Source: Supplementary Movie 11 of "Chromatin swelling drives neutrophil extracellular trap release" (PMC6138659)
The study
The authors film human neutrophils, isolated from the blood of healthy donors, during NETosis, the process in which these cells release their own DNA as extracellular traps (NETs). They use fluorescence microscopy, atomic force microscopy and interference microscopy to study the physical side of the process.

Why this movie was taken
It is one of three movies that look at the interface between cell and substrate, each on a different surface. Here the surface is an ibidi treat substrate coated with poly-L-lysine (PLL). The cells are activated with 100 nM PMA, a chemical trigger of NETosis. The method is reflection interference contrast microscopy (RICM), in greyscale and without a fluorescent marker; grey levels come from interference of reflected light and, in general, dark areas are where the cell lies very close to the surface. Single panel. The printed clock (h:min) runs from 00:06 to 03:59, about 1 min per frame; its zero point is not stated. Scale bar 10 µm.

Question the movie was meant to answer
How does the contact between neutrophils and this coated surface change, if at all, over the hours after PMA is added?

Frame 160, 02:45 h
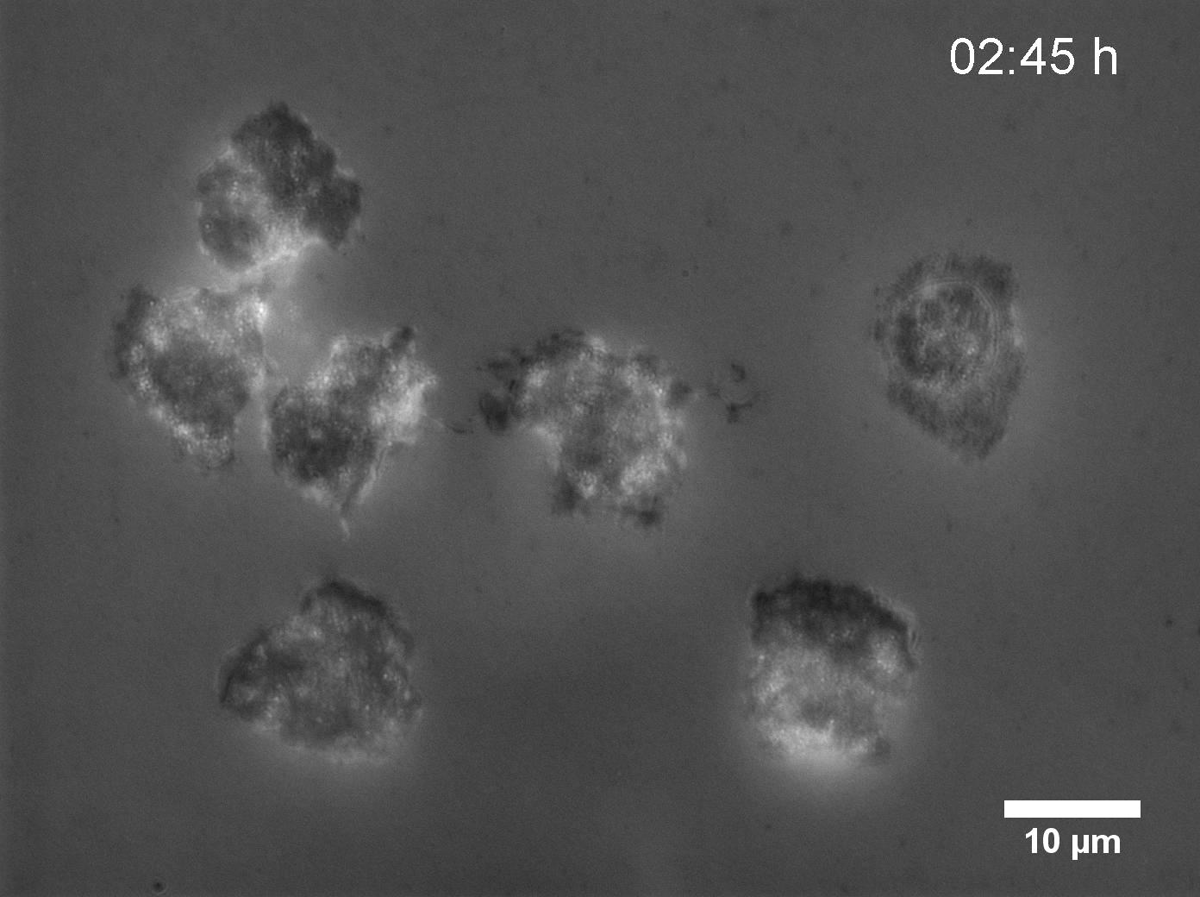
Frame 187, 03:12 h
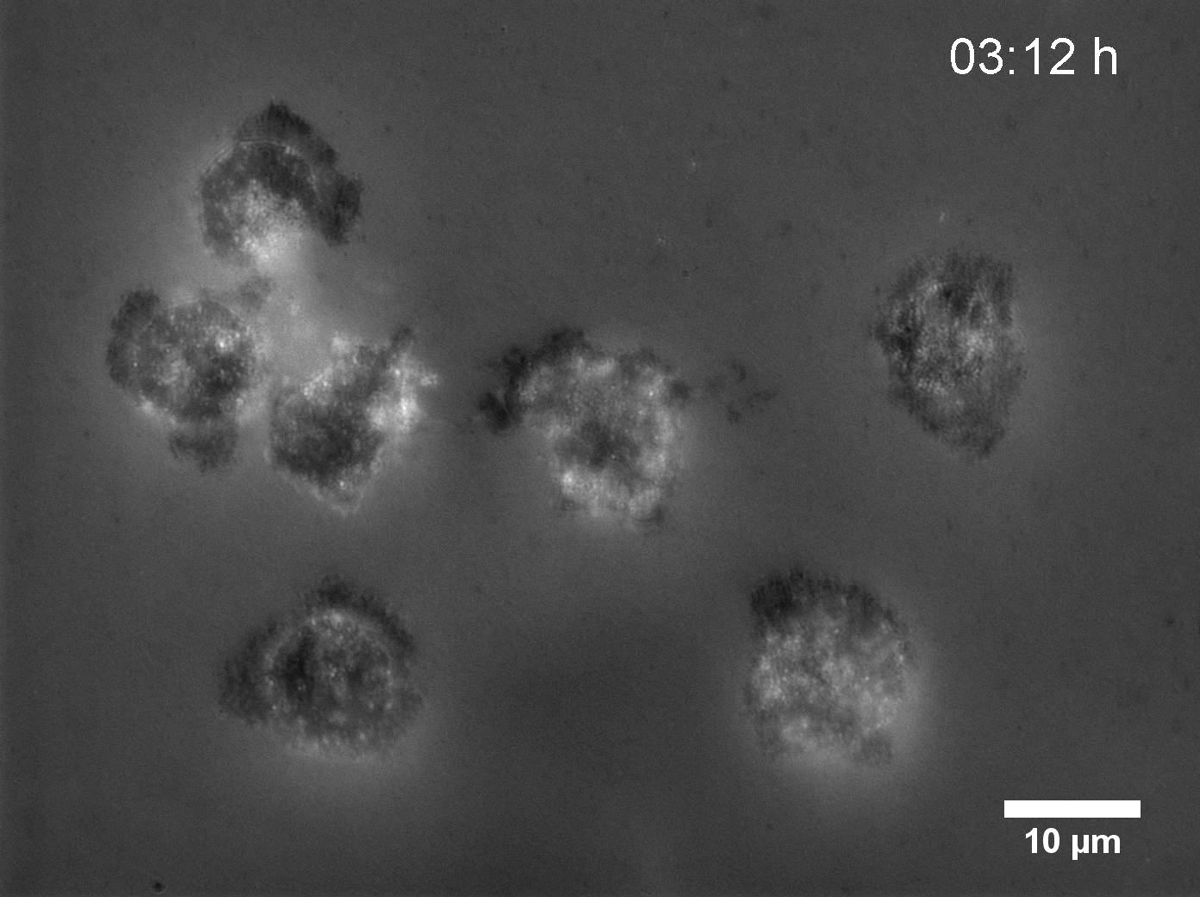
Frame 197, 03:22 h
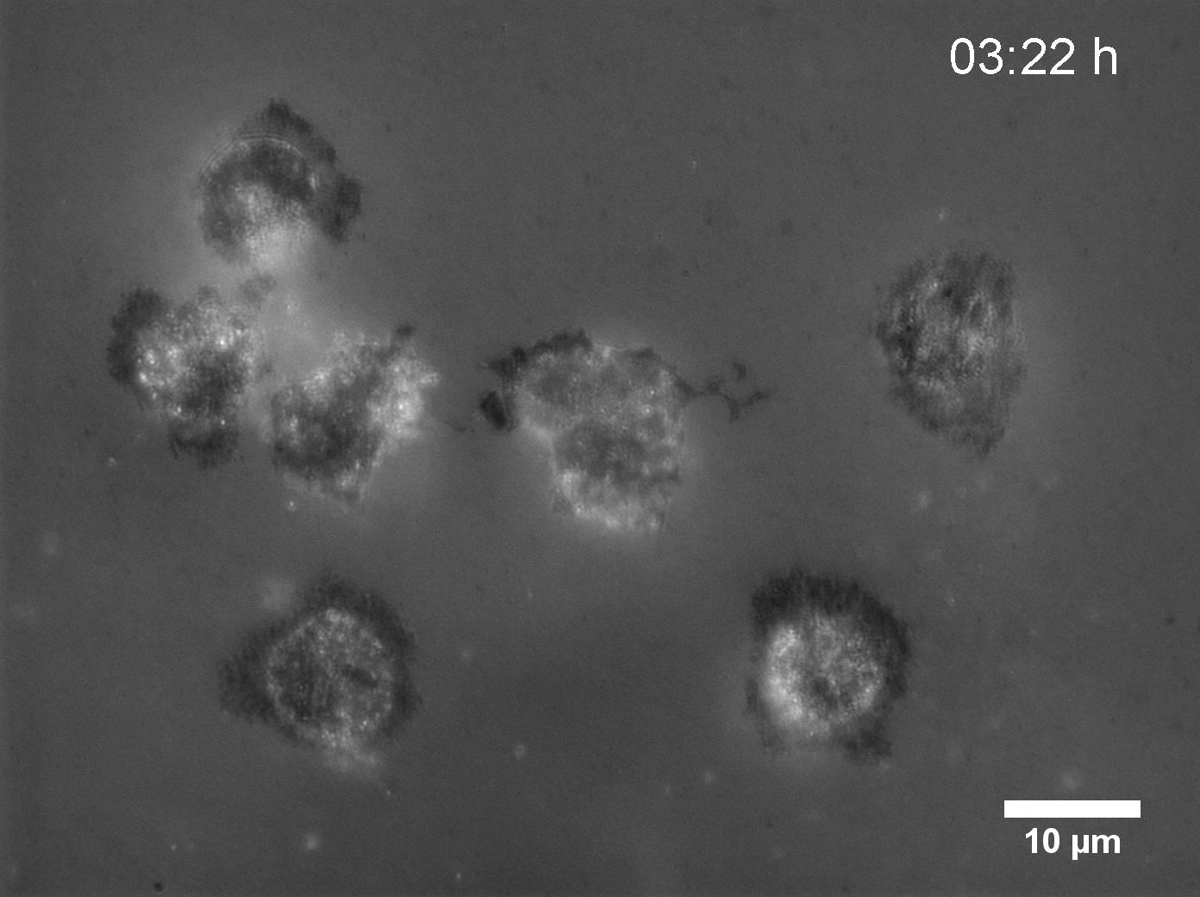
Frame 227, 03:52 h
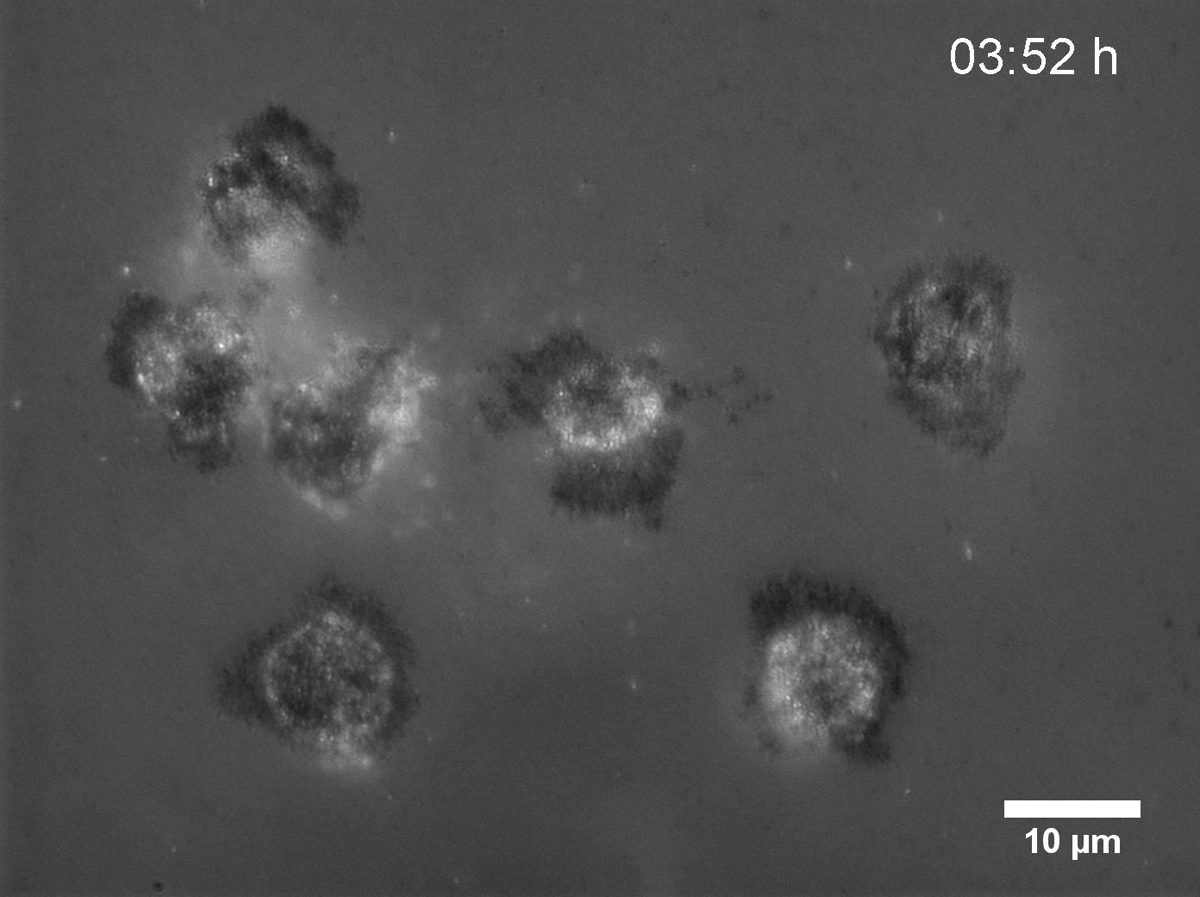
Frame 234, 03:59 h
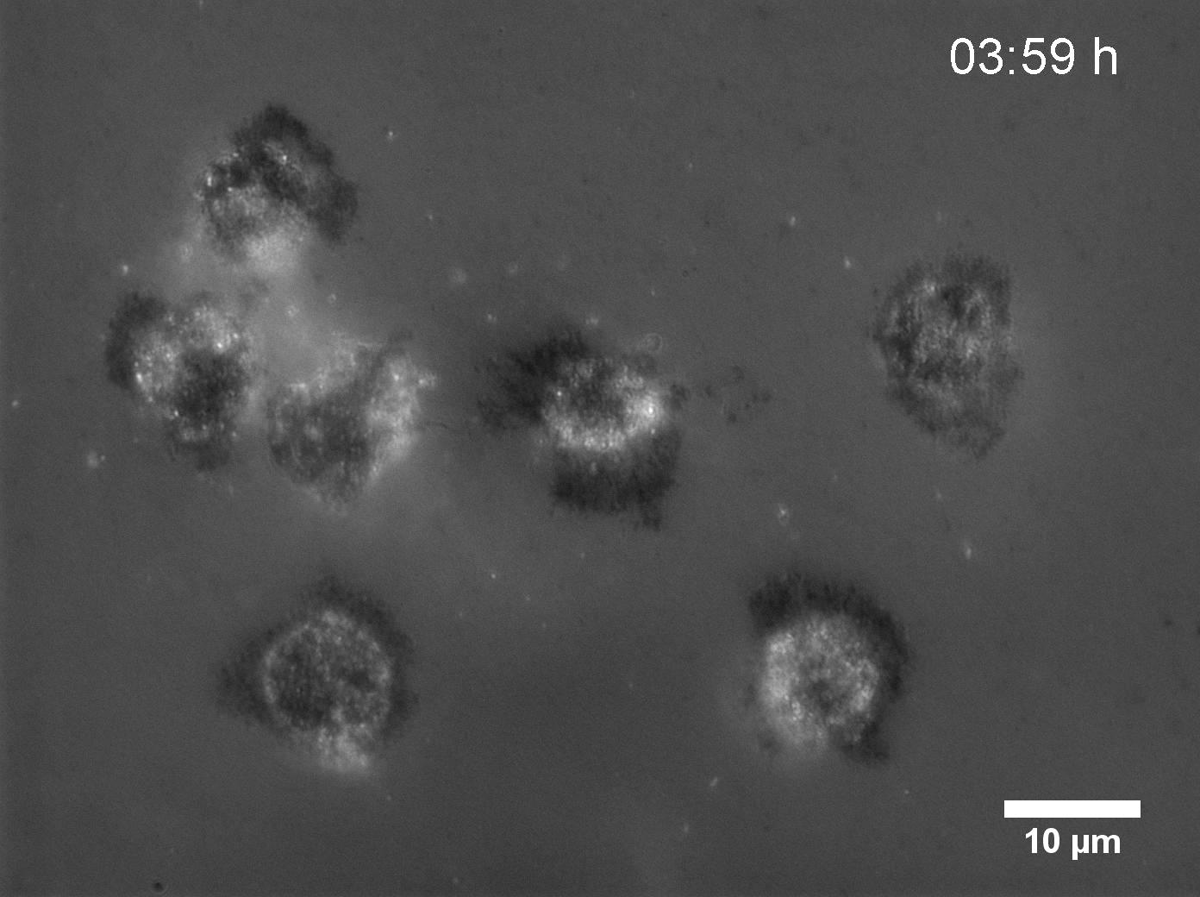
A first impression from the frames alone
Slow rounding ends in a one-minute collapse, after which the abandoned margin looks more closely apposed. Seen: in the lower-right and central cells, a smooth ring about 9-10 µm across is stable for minutes. Between consecutive frames it becomes a smaller, brighter granular core, the halo falls and the surrounding skirt darkens. The lower-left and far-left cells also change abruptly, within about a minute. Established: PMA-induced NETosis involves chromatin swelling and then membrane rupture. Inference: the ring may be a pressurised, rounded body, and rupture may relieve membrane tension so that surface attraction pulls the emptied membrane down. Contact would then tighten at death instead of being released.

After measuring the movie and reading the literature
Dying neutrophils collapse; lost glare darkens their edge
Late in trap release, two of seven filmed neutrophils collapse fully within one minute and two more change abruptly, and the membrane around them looks darker mostly because the cell's own glare disappears, so it is not shown to grip the surface more tightly.

Neutrophils treated with PMA swell their chromatin, round up and finally burst. On poly-lysine, 2 of 7 filmed cells show the last step clearly: a smooth ring nearly 10 µm across is replaced, between frames 196 and 197 in one and 226 and 227 in the other, by a rough bright core. These are the largest one-frame changes in either crop, on a steady background. Two more cells change abruptly but less completely. Specks in the medium jump at both main events, as spilled contents might. Similar collapses occur in both other RICM movies opened. The observation stands for these cells.

The reading that the abandoned margin becomes more closely apposed is not supported. No dye entry or gap height can be measured here, so neither rupture nor contact is tested directly. What can be tested is whether the darkening belongs to the skirt. It mostly does not: bare glass, which carries no membrane, darkens in 4 of 4 cells (for instance 103 to 68 beside a skirt falling from 94 to 55). A tall rounded cell throws defocused light around itself, and collapse removes it. A glow model fitted only to bare glass predicts at least the mean skirt drop in the 2 cells tested. Fine texture in the outer skirt gains no contrast in 4 of 4 cells. In Movie 10 the darkening fades with distance from the body within one continuous skirt.

Some measurements go the other way. Net skirt contrast rises in 3 of 4 cells, and the change has a small negative step at the skirt edge in 3 of 4, beyond the null range in the lower-right cell. Texture rises slightly in a few zones of Movies 9 and 10. The glow model extrapolates and overpredicts. A real change of a few grey levels is therefore possible, and the strip vacated by the ring may be newly settled or merely uncovered membrane. An optical effect of escaping cytosol was not tested.

The source paper already reports rounding, membrane left bound, and rupture under 100-200 Pa. It does not discuss skirt grey level at collapse; a referee noted that the RICM was not quantified, and its contrast was adjusted afterwards. Searches found no report of contact tightening at NETotic rupture. What remains is a well-timed view of an expected event and a caution: in this RICM, darkening beside a collapsing cell must be compared with bare glass before it is read as adhesion.

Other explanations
1. Tension relief pulls the skirt closer. For: net contrast up in 3 of 4 cells, edge jump negative in 3 of 4, LR beyond its null. Against: bare glass darkens in 4 of 4, FL goes the other way, no texture gain in 4 of 4, glow model suffices in 2 of 2. About 10% as main cause; about 25% as a small contribution of a few levels.
2. Membrane is laid onto the annulus just vacated by the ring. For: the largest drop is there (68 levels in C) and its pattern changes (texture slope about 0.4). Against: the bright ring edge leaves, and membrane already there would simply be uncovered. About 25%, alongside glow loss.
3. Refractive-index change as cytosol escapes, altering reflection at constant gap: untested, about 15% as a contribution.
4. Focus, drift, lamp or splice artefact: rejected for LR and C (flat background, one cell at a time); LL is less secure because of the dip at frame 190.
5. Retraction without rupture: disfavoured by one-frame abruptness, granular core and specks at frames 197 and 227; about 10%.

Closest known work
Nearest, opened: PMC6138659 (the source). Same: rounding under swelling pressure, membrane left bound, rupture, NET release. Left as new: only the timing and grey-level behaviour of the skirt at collapse, which is mostly glow loss.
PMC6781793 (opened, passages): same group, RICM of fixed neutrophils on glass, PLL and PLL-g-PEG; no rupture dynamics.
PMC10486724 (opened, passages): AFM of NETosis, adherent membrane 'halo' and membrane disruption at fixed times; no gap change at rupture.
PMC10043271 (abstract only): liposomes that adhere, spread and rupture; a physical analogue.
PMC7132277 (tried, not in the open collection).
No paper on tighter contact at NETotic rupture came up; the searches match titles and abstracts only.

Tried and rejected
Plain skirt intensity: misleading, because bare glass darkens too. Threshold mask for Movie 10's upper-right cell failed; the repeat looked like support for tightening until distance zones showed a graded fall. Time course for C used a misplaced centre, not used. A check output was truncated for LR; a check replaced it. Automated ring and core diameters failed (0.6-0.8 µm), not used. Static particle counts were too noisy. The glow model was not fitted to LL or FL.

